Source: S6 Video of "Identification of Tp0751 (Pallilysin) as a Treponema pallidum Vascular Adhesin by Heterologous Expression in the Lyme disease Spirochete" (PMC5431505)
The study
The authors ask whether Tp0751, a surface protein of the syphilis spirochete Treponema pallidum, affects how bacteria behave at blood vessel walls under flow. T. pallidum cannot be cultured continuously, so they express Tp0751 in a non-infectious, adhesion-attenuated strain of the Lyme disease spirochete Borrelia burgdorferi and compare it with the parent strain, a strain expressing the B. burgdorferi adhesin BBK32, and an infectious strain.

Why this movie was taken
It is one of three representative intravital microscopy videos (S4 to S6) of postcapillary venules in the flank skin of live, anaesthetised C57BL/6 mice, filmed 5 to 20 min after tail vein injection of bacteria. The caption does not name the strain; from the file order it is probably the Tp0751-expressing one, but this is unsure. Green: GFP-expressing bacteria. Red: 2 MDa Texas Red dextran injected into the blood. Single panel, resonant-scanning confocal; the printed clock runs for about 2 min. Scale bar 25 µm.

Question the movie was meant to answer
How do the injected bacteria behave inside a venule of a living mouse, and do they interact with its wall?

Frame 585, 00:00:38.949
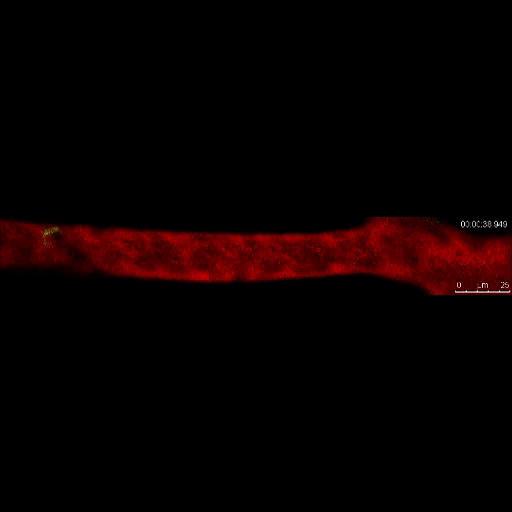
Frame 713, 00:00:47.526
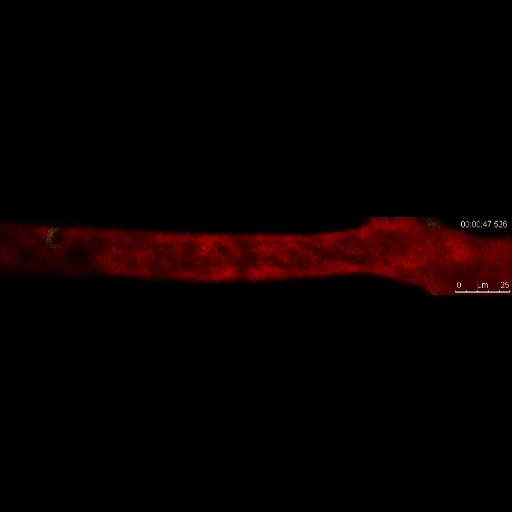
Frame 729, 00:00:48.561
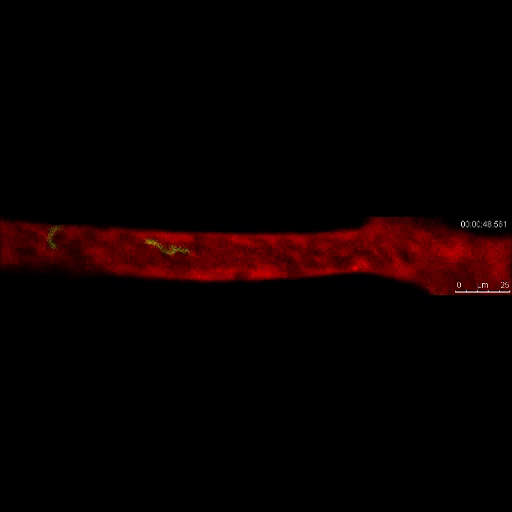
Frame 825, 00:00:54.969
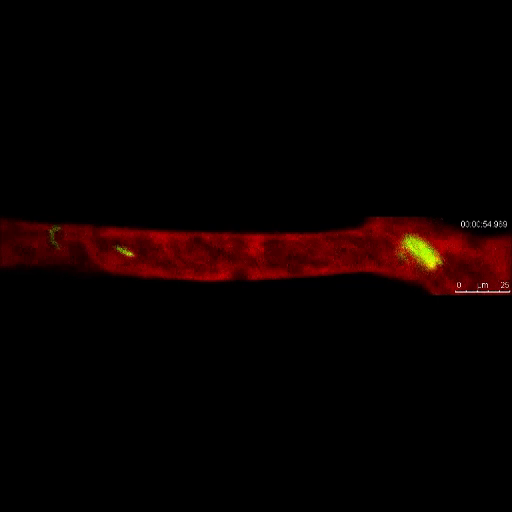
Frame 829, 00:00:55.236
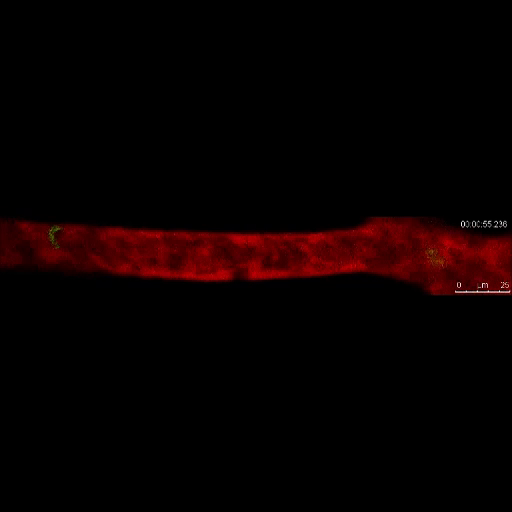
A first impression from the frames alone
The first arrested spirochete may be riding on, or being engulfed by, an adherent leukocyte. Seen: from 38.7 s the cell curves around a dextran-excluding body about 5 µm wide that persists while other shadows change. The cell then goes from hook to C to straight rod to a small, very faint signal. It creeps roughly 8-11 µm downstream, and a wall indentation beside it deepens and shifts the same way. Inference: dark-body growth, co-movement, loss of extended shape and GFP fading together would fit binding to a crawling phagocyte and perhaps uptake, where acidification can quench GFP. The movie was designed around endothelial adhesion, so this would change what is counted as a wall hold. Bleaching and focal drift are serious alternatives for the fading, and the leukocyte identity is a guess.

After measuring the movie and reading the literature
Stopped spirochete curves around a dark body
In a live mouse venule, one of three bacteria that stopped in the flow lay curved around a dark, cell-sized body, perhaps a white blood cell stuck to the wall, and both ended up further downstream, but whether they were attached is untested and nothing shows that the bacterium was swallowed.

The tests that would decide this, a leukocyte label and z-stacks, cannot be run on the file. Two that could be run, step-wise coupling and overlap of held cells with dark bodies, came out null. What follows is therefore mainly a description of one cell.

In this venule most spirochetes flash past, but three are held for tens of seconds. The first stops between 38.4 and 38.7 s and stays. It lies as a hook, then a C, around a discrete dextran-excluding body, and the dark patch is not a display effect. The body came into view about 3-5 s before the bacterium stopped, close to a change of optical plane, so it may have been there already.

Both finish downstream, the bacterium by about 11 µm at 0.17 µm/s and the body at about 0.11 µm/s, while another dark body stays put. After linear detrending a correlation of 0.60 remains (p=0.019; neighbour -0.30). Much speaks against tight coupling: steps do not correlate, vertical positions do not, the two move in opposite directions at about 47-60 s, the bacterium slides from one side of the body to the other, and a quadratic detrend gives the unrelated neighbour a value as large in size.

A leukocyte is a reasonable guess for the body, because skin venules carry about 1.6-1.75 adherent leukocytes per 100 µm without infection; the creep fits neither published dragging nor stationary adhesion. But only 1 of 3 held cells shows the arrangement. The second looks close to a dark body by eye, yet its measured overlap was no better than chance; the third has no dark body. Endothelial holding beside an adherent cell remains a serious rival.

Engulfment is not supported. The second cell also fades, partly perhaps by nearing the frame edge, the third brightens late, and the optical plane shifts. Bleaching at full laser power plus drift is enough.

The other in vivo movies, S4 and S5, have no comparable hold and so neither repeat nor refute it. The paper's Fig. 5 and supplement count pauses and name the strain as Bb-Tp0751, without leukocytes or hold durations. The nearest work is PMC2542414, which describes spirochete interactions in the same vessels; capture of blood-borne bacteria by marginated neutrophils is known in lung and capture of Borrelia by phagocytes in culture and skin. What is left is one possible case, worth repeating with labelled leukocytes and z-stacks.

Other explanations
1. Held on endothelium beside a separate adherent cell, not attached to it: about 30%. For: overlap of held cells with dark areas not above chance; third cell held with no dark body (contrast about 0); steps uncorrelated; opposite movement at 47-60 s. Against: curve follows the body.
2. Bound to a dark body that is not a leukocyte (platelet or red-cell clump, endothelial bulge): about 15%. For: no label. Against: about 6-8 µm of movement along the vessel makes a fixed bulge unlikely (inference).
3. Apparent co-movement from tilt or axial drift of the vessel changing what is in plane: about 5%. For: two notches fade together, wall shifts 2-3 px. Against: static body does not move downstream.
Separate question, cause of the fading: bleaching plus drift out of plane about 85%, uptake with acid quenching about 5%. For bleaching/drift: lasers at 100%, second cell also fades, third brightens. Against simple bleaching: decay is not fastest at arrest. Caveat: the second cell nears the frame edge.

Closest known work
Nearest: PMC2542414 (opened, passages): Borrelia tethering, dragging and stationary adhesion in mouse skin venules, with normal baseline adherent leukocytes. Same tissue and method; the retrieved passages do not describe spirochetes on leukocytes. PMC8089477 (opened, passages): marginated lung neutrophils capture circulating E. coli particles within seconds; same kind of event, different bacterium and organ.
Others opened (passages): PMC2408724, spirochete contacts on the luminal wall; PMC10434219, neutrophil adhesion from 4 h as an activation readout; PMC8301104, macrophages capture and compact Borrelia in culture; PMC12546650, neutrophils with phagocytosed Borrelia at the bite site in skin; PMC4686178, vascular transmigration; PMC9166660, no match for leukocyte terms.
What is left as new: one possible case of a spirochete held on an adherent blood cell inside a skin venule within 20 min of injection, with slow creep.

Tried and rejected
- Overlay crosstalk as cause of the dark patch: rejected.
- Stage drift as cause of the creep: unlikely.
- Raw r=0.98 as proof of coupling: rejected; shared trend.
- Quadratic-detrended r=0.68 as proof: rejected; a neighbour gives -0.71.
- Step correlation: null, weak power.
- y-axis coupling: not found.
- Placement test: null for 3 of 3 cells (p=0.14 to 1.0; masks leave out wall notches); no positive control.
- Second held cell as a repeat: withdrawn after its overlap of 0.02 during the hold.
- Fading as evidence of uptake: rejected.
- Growth of the dark body: not separable from change of plane.
- Automatic track of the second body followed the wall edge; not used.
- S3 arrest check: coarse, no positive control.
No calls remained for further tests when this report was revised.

